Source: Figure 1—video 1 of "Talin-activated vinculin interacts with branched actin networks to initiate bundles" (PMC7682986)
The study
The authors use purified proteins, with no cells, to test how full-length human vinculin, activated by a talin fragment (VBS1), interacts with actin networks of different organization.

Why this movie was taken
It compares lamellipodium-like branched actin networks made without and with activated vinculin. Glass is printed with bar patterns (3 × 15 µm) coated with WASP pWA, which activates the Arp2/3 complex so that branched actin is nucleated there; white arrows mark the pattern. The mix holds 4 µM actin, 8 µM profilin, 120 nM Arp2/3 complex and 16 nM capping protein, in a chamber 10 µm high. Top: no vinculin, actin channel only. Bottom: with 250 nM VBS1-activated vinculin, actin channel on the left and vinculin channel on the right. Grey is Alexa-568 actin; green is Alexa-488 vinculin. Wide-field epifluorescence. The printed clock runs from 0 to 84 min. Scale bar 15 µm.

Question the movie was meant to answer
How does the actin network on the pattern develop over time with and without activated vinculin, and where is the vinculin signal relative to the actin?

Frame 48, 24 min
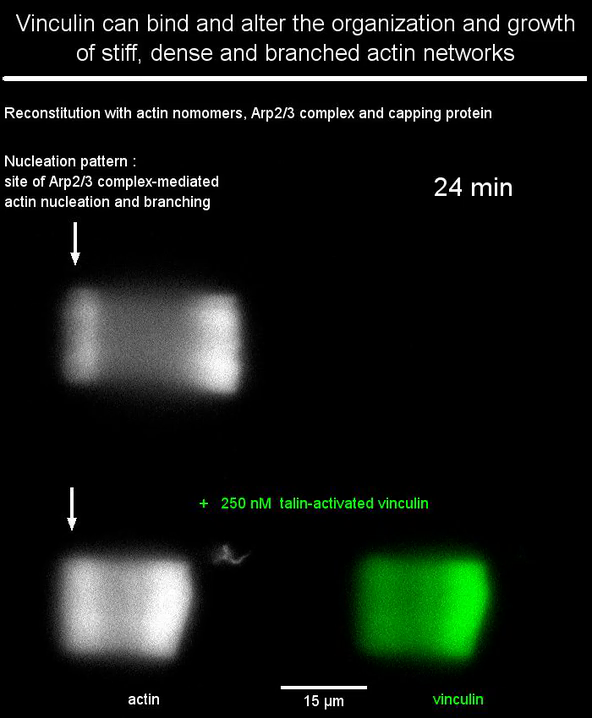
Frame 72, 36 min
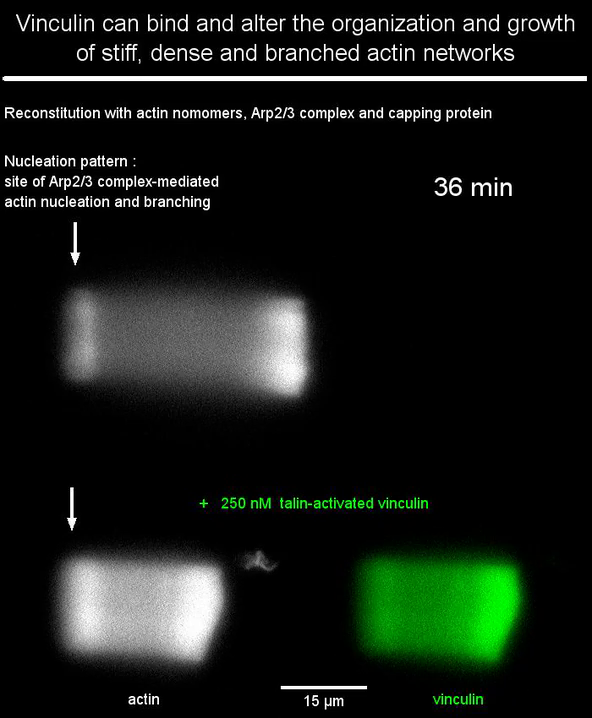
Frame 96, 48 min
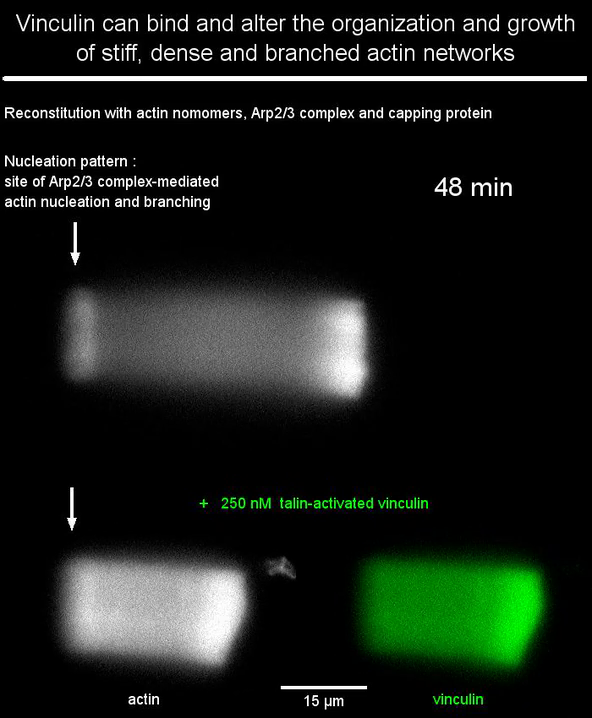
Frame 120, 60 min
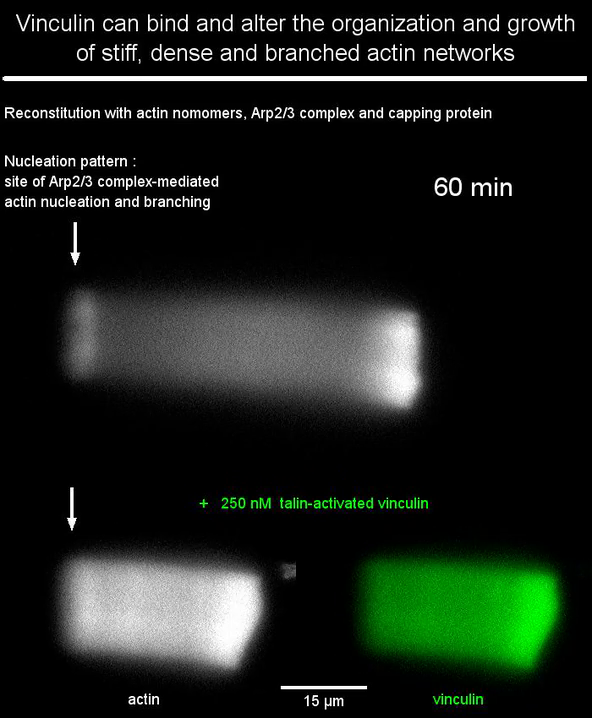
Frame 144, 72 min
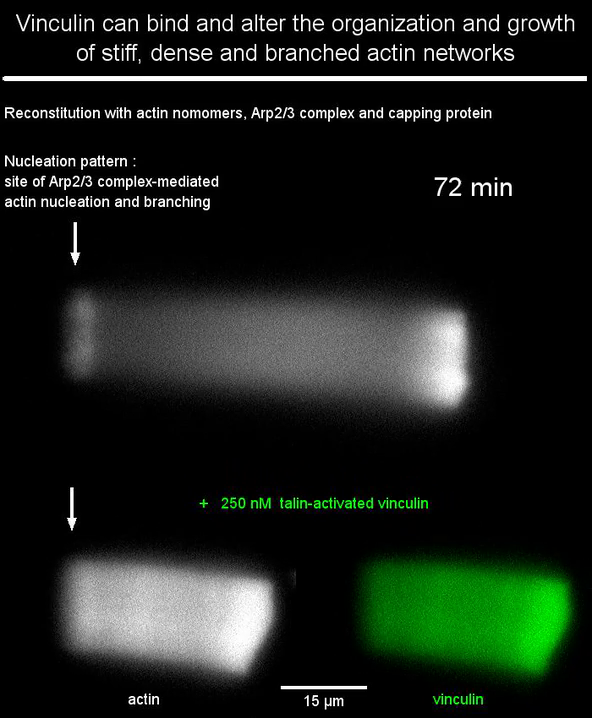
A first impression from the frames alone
Extension and thinning are uncoupled: the vinculin-bound sheet nearly stalls while staying dense, and the vinculin-free sheet keeps extending while its new network becomes sparse. Seen: after 36 min the vinculin-bound edge slows to about 0.1 µm/min, yet actin near its pattern is only about 15% dimmer than its middle. The vinculin-free edge still moves about 0.6 µm/min while its newest network falls to about half the brightness of its middle or less. Total actin signal stays similar if the panels share a display range. Established: in this kind of assay without vinculin, denser networks grew more slowly through local monomer depletion. Inference: vinculin may set how a similar amount of actin is divided between length and density, by crosslinks that resist expansion or by making a denser gel that starves itself of monomer. There is one network per condition, and near-saturated display could hide further density in the vinculin sheet.

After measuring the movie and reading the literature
Vinculin trades actin sheet length for density
In one movie, an actin sheet with active vinculin gathered about as much total actin as a sheet without it, in half the length; as growth ran down, the vinculin sheet slowed at nearly steady density whereas the other both slowed and turned sparse.

What is missing comes first. The movie holds one sheet with vinculin and one without, as display-scaled images. No replicate time course, raw intensity, late monomer addition or mutant is available, so cause is untested.

A branched actin sheet grows by adding network at the stripe and pushing older network away. Its length records speed; brightness along it records how densely each part was made.

The observation is mostly right. Without vinculin the sheet slows from 0.95 to 0.60 um/min and its newest network falls to 0.48 of the middle's brightness by 81 min. With vinculin it slows from 0.46 to 0.15 um/min while its newest network stays at 0.93. The reader understated the mean rates after 36 min, which are 0.73 and 0.20. A slow sheet shows older material at a given distance, so I matched network by birth time: material born at 60 min is 0.60 as dense as that born at 24 min without vinculin, and 0.92 with it. Changing the assumed stripe position leaves this standing. From birth 24 to 66 min, lost density carries 58-64% of the decline in density times speed without vinculin, and 4-7% with it.

Total signal in the two sheets stays within 8% from 12 to 81 min. This is suggestive, not firm. It differs by up to 17% before 12 min, window-by-window rates scatter from 0.74 to 1.34, and another gamma breaks the match. Fig. 1F, read by eye, suggests about 25% less total with vinculin at the endpoint.

Profiles aligned to the moving tip nearly overlay in both sheets, so density is set near the stripe rather than by later compaction or stretching. My inference is a declining supply, probably monomer. 'Uncoupled' misdescribes the control, where speed and density fall together.

The source already reports shorter, denser networks with vinculin in many replicates (Fig. 1F), and leaves open whether vinculin reorganizes network or alters nucleation or polymerization. Ring controls show that VBS1 alone or vinculin alone does little, but bars were not tested that way in what I saw. The nearest known result is denser-is-slower by monomer depletion in this bar assay without vinculin. Load can also give slow, dense networks.

So this is a new case of a known kind. Left as new is the division of the decline between speed and density, seen in one sheet per condition. Raw time courses of replicate bars would decide it: clearly lower early total actin with vinculin, or one shared rate-density relation, would refute it.

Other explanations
(1) Ordinary density-dependent growth (about 30%; overlaps the best explanation). Vinculin raises density by any route and denser networks grow slower by local depletion, as PMC5608943 showed without vinculin. Against: in the control, density and speed fall together, so one fixed rate-density curve does not fit; that relation plus a falling pool might. The refuting test (rate-density relation over many bars) could not be run.

(2) Drag or load (about 10%). Load slows and densifies branched networks in PMC9328761, with actin network rate falling to about 50% near stall. Here total stays near 1.0 while speed is about halved. Force was not measured.

(3) Vinculin inhibits actin assembly or Arp2/3 as the main cause (about 10%). Total falls little here, but Fig. 1F allows about 25% less.

(4) Display range, saturation, thickness or focus explain most of the density contrast (about 5%). Speeds are immune to display range. Thickness was not measured.

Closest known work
Nearest, opened: PMC5608943, same 3 x 15 um bar assay without vinculin; denser networks grow slower through local monomer depletion, and architecture changes growth at equal density. Differs: density set by NPF or spot spacing. Left as new: vinculin as the agent, and how the decline over time divides between speed and density.

PMC7682986 (opened; source): same shorter, denser endpoint; I found no time course of total actin or new-network density.

PMC9328761 (opened): load slows and densifies branched networks; density x velocity used as flux, falling to about half near stall. Differs: external force, no vinculin.

PMC6417862 (opened): length of patterned networks with cofilin; actin-only networks elongated steadily, unlike the slowing control here. Differs: no vinculin.

PMC11568829 (opened): vinculin-Arp2/3 interaction inhibits branched actin in cells; the linker did not alter nucleation in vitro.

PMC6586355, PMC7148320 (not opened; search openings only): competition for a limited protein pool, or monomer depletion.

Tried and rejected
Bulk compaction as the density source and stretching as the thinning source: tip-anchored profiles change only 10-20% in both sheets. Age sampling as the source of the near/middle contrast: birth matching keeps it at every stripe offset tried. Saturation as the source of equal totals: capping lowers the ratio only to 0.87-0.99, though true intensity above the ceiling is unknown. Window totals of a check: background median failed once sheets filled the window; replaced by segmented totals. Exact flux equality: rejected. Display-independent total: rejected. 'Uncoupled' for the control: rejected, its speed and new density fall together. Strict stall: rejected. A wholly constant vinculin network: narrowed, its vinculin signal in newest network falls to 0.79-0.86 of that born at 24 min. Ring movies as replicates: not comparable.

